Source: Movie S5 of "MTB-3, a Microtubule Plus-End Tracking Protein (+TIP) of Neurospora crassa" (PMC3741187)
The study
The authors study MTB-3, the EB1 homologue of the filamentous fungus Neurospora crassa, by tagging it with GFP and by examining strains in which the mtb-3 gene is deleted, including how their microtubules are arranged and behave.

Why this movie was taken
Microtubules were filmed in living mature hyphae of wild type and of the mtb-3 deletion mutant, for comparison. Green is beta-tubulin-GFP, which labels microtubules. Single panel, live laser scanning confocal microscopy. The printed clock runs from 0.0 to 116.7 s; no scale bar is visible in the frames supplied. The label in the frames says wild type, whereas the caption for this file says mtb-3 deletion mutant and gives wild type as Movie S6. The two captions are probably swapped, so the strain is taken here as wild type, with some uncertainty.

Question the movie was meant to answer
How are microtubules arranged in a mature hypha, including near its apex, and how do they change over time?

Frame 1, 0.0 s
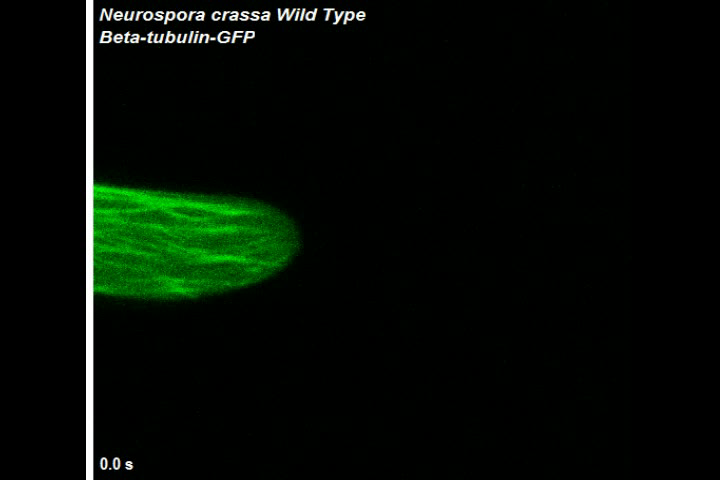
A mature Neurospora hypha is a tube that extends only at its tip, where secretory vesicles, gathered in other work at the Spitzenkörper, deliver membrane and wall-building enzymes. Microtubules are thought to be its long-distance tracks: kinesins and dynein move vesicles and organelles along them, and they help position nuclei. Each microtubule grows and shrinks mainly at its plus end, where EB1 proteins such as MTB-3 bind and influence these dynamics. This hypha is labelled wild type, and the identical recording is also deposited under the wild-type caption, so the mutant caption is almost certainly misplaced. It should show how the array is arranged, and remodelled during growth, when MTB-3 is present.

At the start, beta-tubulin-GFP reveals a dense array running mostly along the growth axis. The microtubules are gently wavy, cross at shallow angles, and partly merge into brighter stretches, probably several overlapping or bundled together; a strong one follows one flank. Toward the apical dome distinct filaments become sparser and shorter, though some reach well into it, and the outermost tip carries mainly diffuse signal. That haze probably combines unpolymerised tubulin with filaments out of focus. The smooth, tapered dome suits a polarised, growing tip, but a single frame cannot show extension, filament polarity or which ends are growing.

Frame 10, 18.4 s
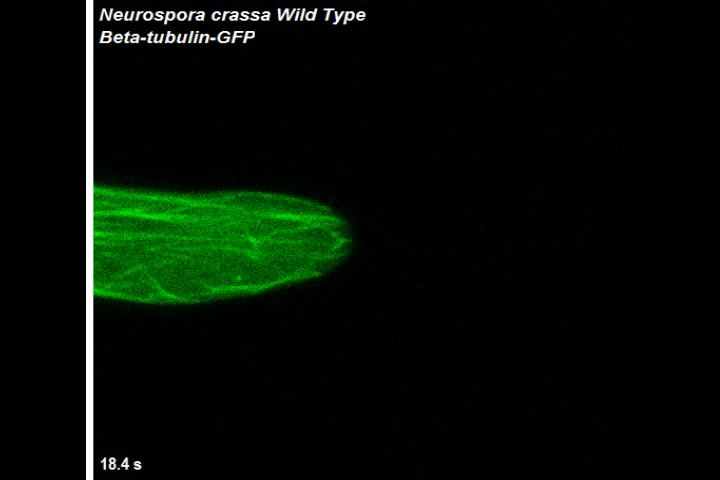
The hypha is extending, confirming an active tip: its apex advances by a little under half a hyphal width in 18.4 s, at a roughly steady pace. The microtubule array is rebuilt as it goes. By 6.2 s several filaments converge on the apex; at 12.3 s the dome holds fewer, and by 18.4 s filaments reach its front again, including a short bent one at the very tip. The mostly diffuse apex seen at the start was therefore a passing state, or a different focal level, rather than a microtubule-free zone.

Behind the tip, a long filament or bundle now follows one flank into the dome, while a kinked group just behind the apex seems to keep pace with the tip between 12.3 and 18.4 s, probably carried by forward-moving cytoplasm. Plus-end growth and shrinkage probably contribute too, but filaments change too much between the roughly 6 s samples to separate polymerisation from sliding, bending or movement through focus.

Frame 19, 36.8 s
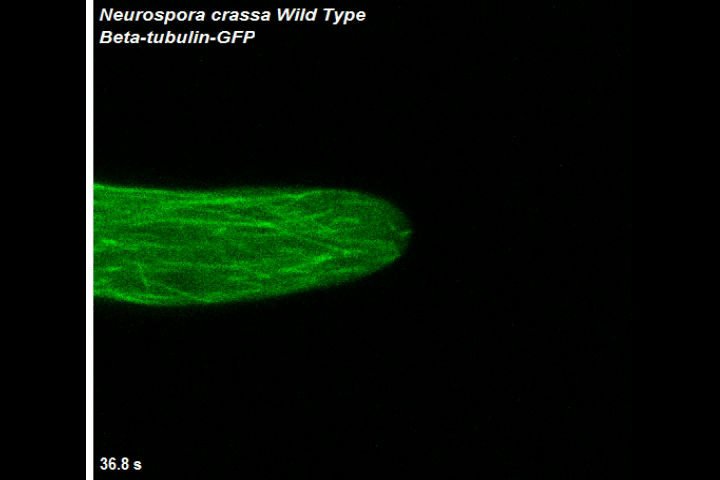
The tip keeps extending at about the same pace, gaining roughly another half hyphal width in 18.4 s. The former dome widens into subapical tube while a new dome forms ahead, as expected if wall delivery is concentrated at the apex. The microtubule array advances with it, so its reach into the tip is maintained rather than left behind.

At the apex, the bent filament gives way to a bright point at the front and filaments along the dome by 24.5 s. At 30.6 s the point sits slightly behind a hazy rim, and by 36.8 s short filaments again touch the front. The point may be a filament end-on or a short bundle; beta-tubulin alone does not mark growing ends.

Behind the dome, a similar kinked group moves forward through 30.6 s, joined by a long wavy filament. That strengthens the case for forward cytoplasmic transport, probably with bending by flow or motors, although filaments may be exchanged between samples.

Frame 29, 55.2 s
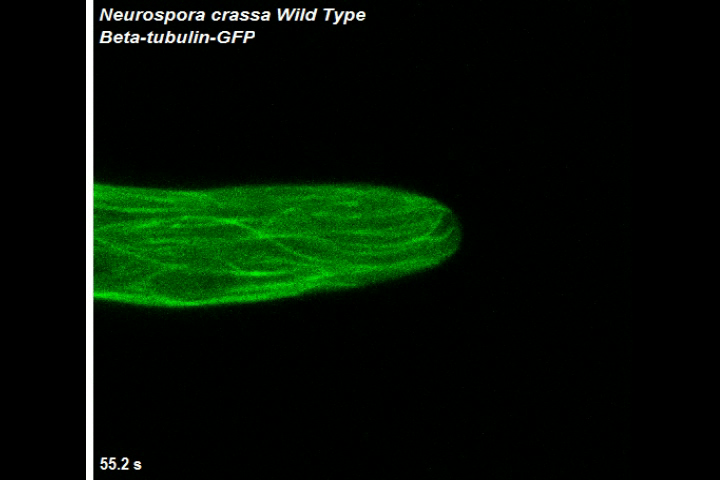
The hypha keeps extending steadily, gaining about 0.4 of its width, while the microtubules inside its dome are reorganised within seconds. At 42.9 s filaments from both flanks converge on the front. By 49.0 s a strong bundle or closely overlapping group ends just behind the apex, and by 55.2 s it is replaced by filaments that curve across the inside of the dome. Microtubules that reach the tip probably either shorten or are deflected along the apical cortex as they grow or are pushed forward, though filaments entering or leaving focus could give the same sequence.

Farther back, a long wavy filament and its crossing with a neighbour remain recognisable from 49.0 to 55.2 s and advance almost as far as the tip. A preserved crossing is hard to explain by growth at filament ends alone, so it strengthens the case for forward transport of the network, probably with the cytoplasm. The apex thus seems to combine transported filaments with faster local turnover or bending.

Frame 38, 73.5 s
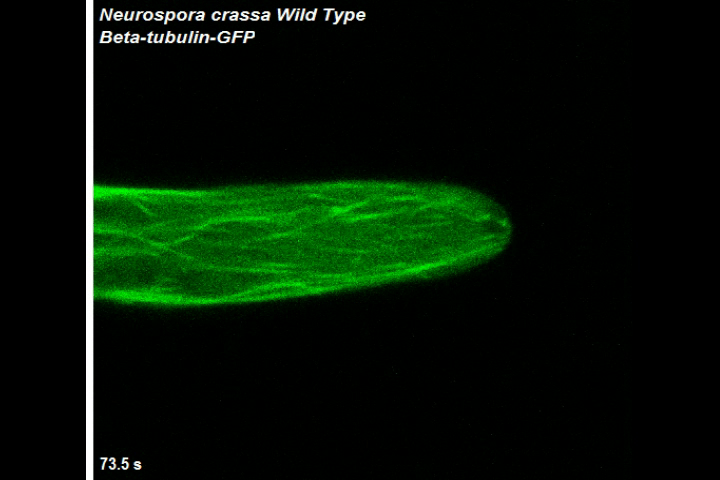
The hypha keeps extending steadily, by about 0.4 of its width, while its apical microtubules shift from curving across the dome to converging on the front. By 61.2 s filaments bend and cross behind the apex, and a small dim area lies between their ends and the tip. At 67.4 s filaments from both flanks meet almost at one point just ahead of this area, and by 73.5 s short bright segments sit at the tip beside it while a strong bundle follows one flank toward it. Such convergence would direct motor-carried vesicles to the growth site. The dim area keeps its place behind the moving tip through all three samples; it may be where the Spitzenkörper's vesicles exclude tubulin, but no vesicle marker shows this.

The wavy filament and crossing seen at 55.2 s cannot be followed further, so that network is only briefly coherent, either remodelled or out of focus. A short bright group behind the dome becomes brighter and more kinked from 67.4 to 73.5 s, but its brightest part hardly advances while the tip moves on. Filaments there may be held back or exchanged, in contrast to the coherent forward movement seen before.

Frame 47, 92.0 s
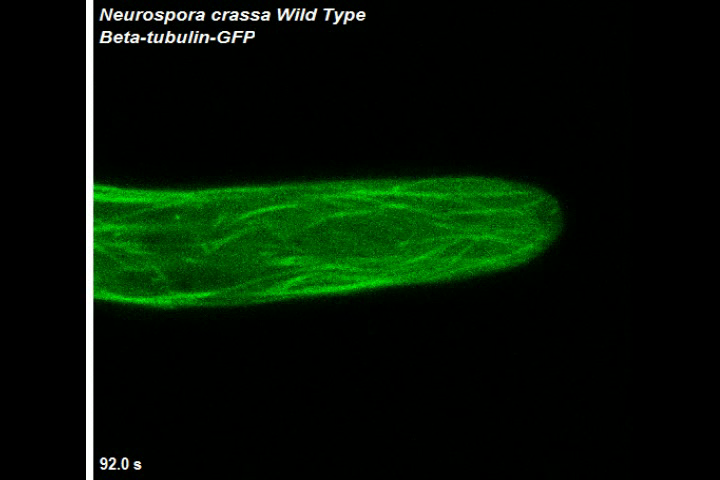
The hypha keeps extending steadily, by about 0.4 of its width, and its apical microtubules converge around a small tubulin-poor region and then spread again. At 79.7 s filaments from both flanks end at the edge of a dim area just inside the apex. At 85.9 s one filament curves along the dome to it while others approach from behind. By 92.0 s the filaments fan more widely through the dome, although a smaller, fainter dim area remains near the front. This area stays with the advancing tip as the filaments around it change, which strengthens the earlier suggestion of a Spitzenkörper excluding tubulin, though a vesicle marker would be needed to confirm it.

Nearly three hyphal widths behind the tip, a different wavy filament and its crossing move forward between 73.5 and 79.7 s, and the filament again by 85.9 s, each time about as far as the tip; a small bright spot does the same from 85.9 to 92.0 s, or nearly so. The wall there stays put, so this is coherent forward transport inside the tube, probably of the cytoplasm as a whole. The bright group just behind the dome lags the tip, however, so transport is uneven or the group is being remodelled. Larger dim patches farther back may be nuclei or vacuoles.

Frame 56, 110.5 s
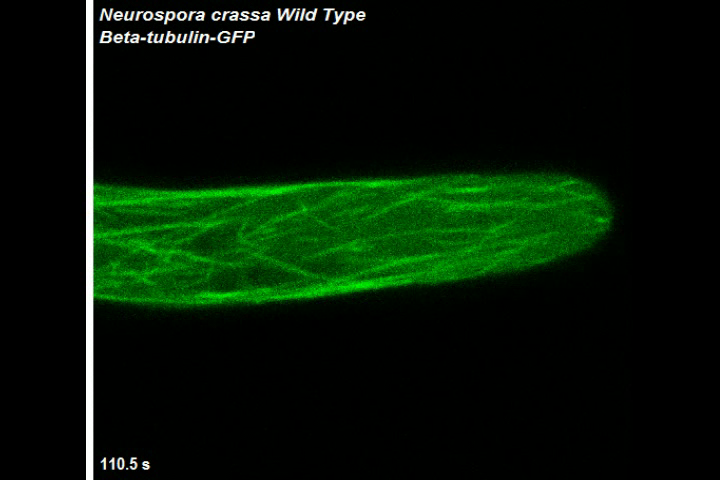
The hypha extends steadily by another 0.4 or so of its width, and its apical microtubules refocus on the growth point, then partly disperse. At 98.1 s a strong filament from one flank ends just behind the apex, with short segments lining the dome around a dim area. By 104.3 s several filaments run to the extreme tip, through where that area should be. By 110.5 s only a short bright segment marks the front, and filaments inside the dome are sparser.

This weakens the earlier idea that a Spitzenkörper excludes microtubules: the dim area is transient or readily penetrated, and in other work on Neurospora microtubules either end near the Spitzenkörper or traverse it to the apical membrane [PMC5133687].

Two to three widths back, the interior moves forward almost as one with the tip. The small bright spot advances as far as the tip from 92.0 to 98.1 s, and from 104.3 to 110.5 s a V-shaped junction, a second junction nearer one flank and a short, nearly transverse filament all do so while keeping roughly their arrangement. Dim patches among them advance too. Filaments and probable organelles moving together fit forward flow of the cytoplasm better than separate motor-driven sliding, though the frames do not show the driving force. Filaments there cross more obliquely, probably bent by flow, motors or organelles.

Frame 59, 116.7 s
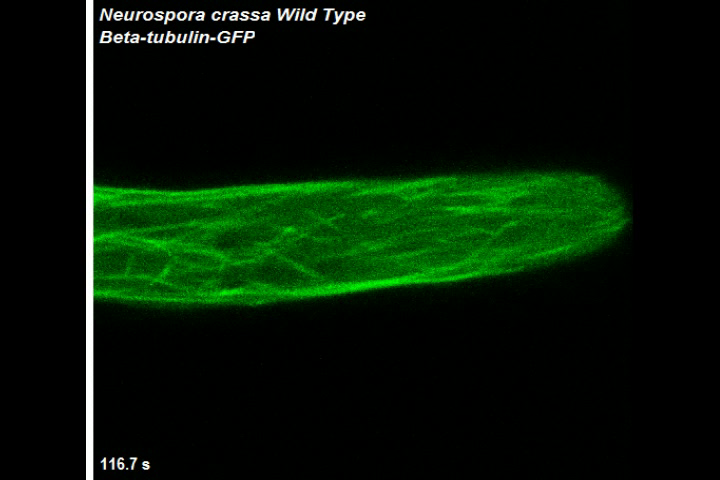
The hypha keeps extending at its earlier pace, gaining about 0.13 of its width in 6 s, and its microtubules reconnect one flank with the growth point. A filament or bundle now curves along the dome to the extreme tip, replacing the short bright segment there, while the rest of the dome carries mostly diffuse tubulin. Plus-end growth, sliding or a focus change could each explain this.

Just behind the dome, a kinked filament appears to stay nearly in place as the tip moves on, and a neighbouring bundle shows no clear advance, although movement along its own length would be hard to see. Farther back the interior keeps moving: a nearly transverse filament advances most of the way with the tip, an oblique filament about two thirds as far. Forward transport is therefore not uniform; some microtubules near the dome are probably anchored, held back by motors, or replaced. The V-shaped junction has been remodelled into a crossing, kinked chain, and short filaments lie almost across the hypha, perhaps bent around organelles.

Overall, a mainly longitudinal array keeps reaching the apex while individual contacts last only seconds. This is the array with MTB-3 present; MTB-3's contribution can be judged only against the deletion strain.

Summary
A hypha grows by adding membrane and wall at its apex. In other work, microtubules are thought to serve as tracks carrying vesicles, organelles and nuclei along the tube. Here the apex advanced by nearly three hyphal widths in 116.7 s, slightly faster before 36.8 s and nearly steadily afterward. The beta-tubulin-GFP array extended with it. Mainly longitudinal, wavy microtubules entered the dome at 0.0 s, although the extreme tip then carried mostly diffuse tubulin. Filaments reached the front by 6.2 s and short ones touched it at 36.8 s. Apical filaments converged at 67.4–73.5 s, fanned out by 92.0 s, ran to the extreme tip at 104.3 s, and partly dispersed by 110.5 s before one flank reconnected with the tip at 116.7 s. Farther back, filaments, crossings and dim patches often moved forward together, about as far as the tip, while the wall stayed put (49.0–55.2 and 73.5–110.5 s). Filaments just behind the dome were less consistent, and some hardly advanced (67.4–73.5 and 110.5–116.7 s). The array is therefore probably maintained by forward cytoplasmic transport combined with polymer turnover, bending and local anchorage near the tip.

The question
This movie answers partly. Arrangement is clear: microtubules run mostly along the growth axis, merge into strong flank bundles, and often converge in the dome and reach the tip (36.8, 73.5, 104.3 and 116.7 s). Well behind the apex, oblique and nearly transverse filaments also appear (98.1–116.7 s). Change over time is clear in outline: the array keeps pace with growth, while apical contacts are rearranged between samples about 6 s apart. Transport is well supported well behind the tip, where whole groups shift together. At the apex, growth, shrinkage, sliding and focus changes cannot be separated, and no plus-end marker is present. The hypha is almost certainly wild type: the label says so and the identical recording is deposited as the wild-type movie. One wild-type hypha, with no mutant recording beside it, cannot show MTB-3's role.

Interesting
First, a small tubulin-poor area recurs behind the apex (clear from 61.2 to 98.1 s), but filaments cross its expected place at 104.3 s. It could be a Spitzenkörper, which microtubules can traverse in other work [PMC5133687]. Confidence is low to moderate; co-imaging FM4-64 or a labelled chitin synthase with tubulin would test it.

Second, by 116.7 s the array near the tip is still mainly longitudinal, whereas two to three widths behind it filaments cross obliquely around dim patches that travel forward with them. Nuclei, vacuoles or flow may bend microtubules as cytoplasm matures. The pattern is fairly clear, the cause uncertain; nuclear and vacuolar markers with z-stacks would test it.

Third, the growth axis drifts slightly toward one flank. Until about 49 s the stronger bundles lie along that same flank; from 55.2 s they lie mostly along the opposite one, especially at 73.5 and 116.7 s. Uneven tracks might bias vesicle delivery, but the switch of sides without a matching reversal of drift argues against a simple link, and focus could shift the balance. Confidence is low; one could correlate bundle position with later turning across many hyphae, then locally perturb microtubules.

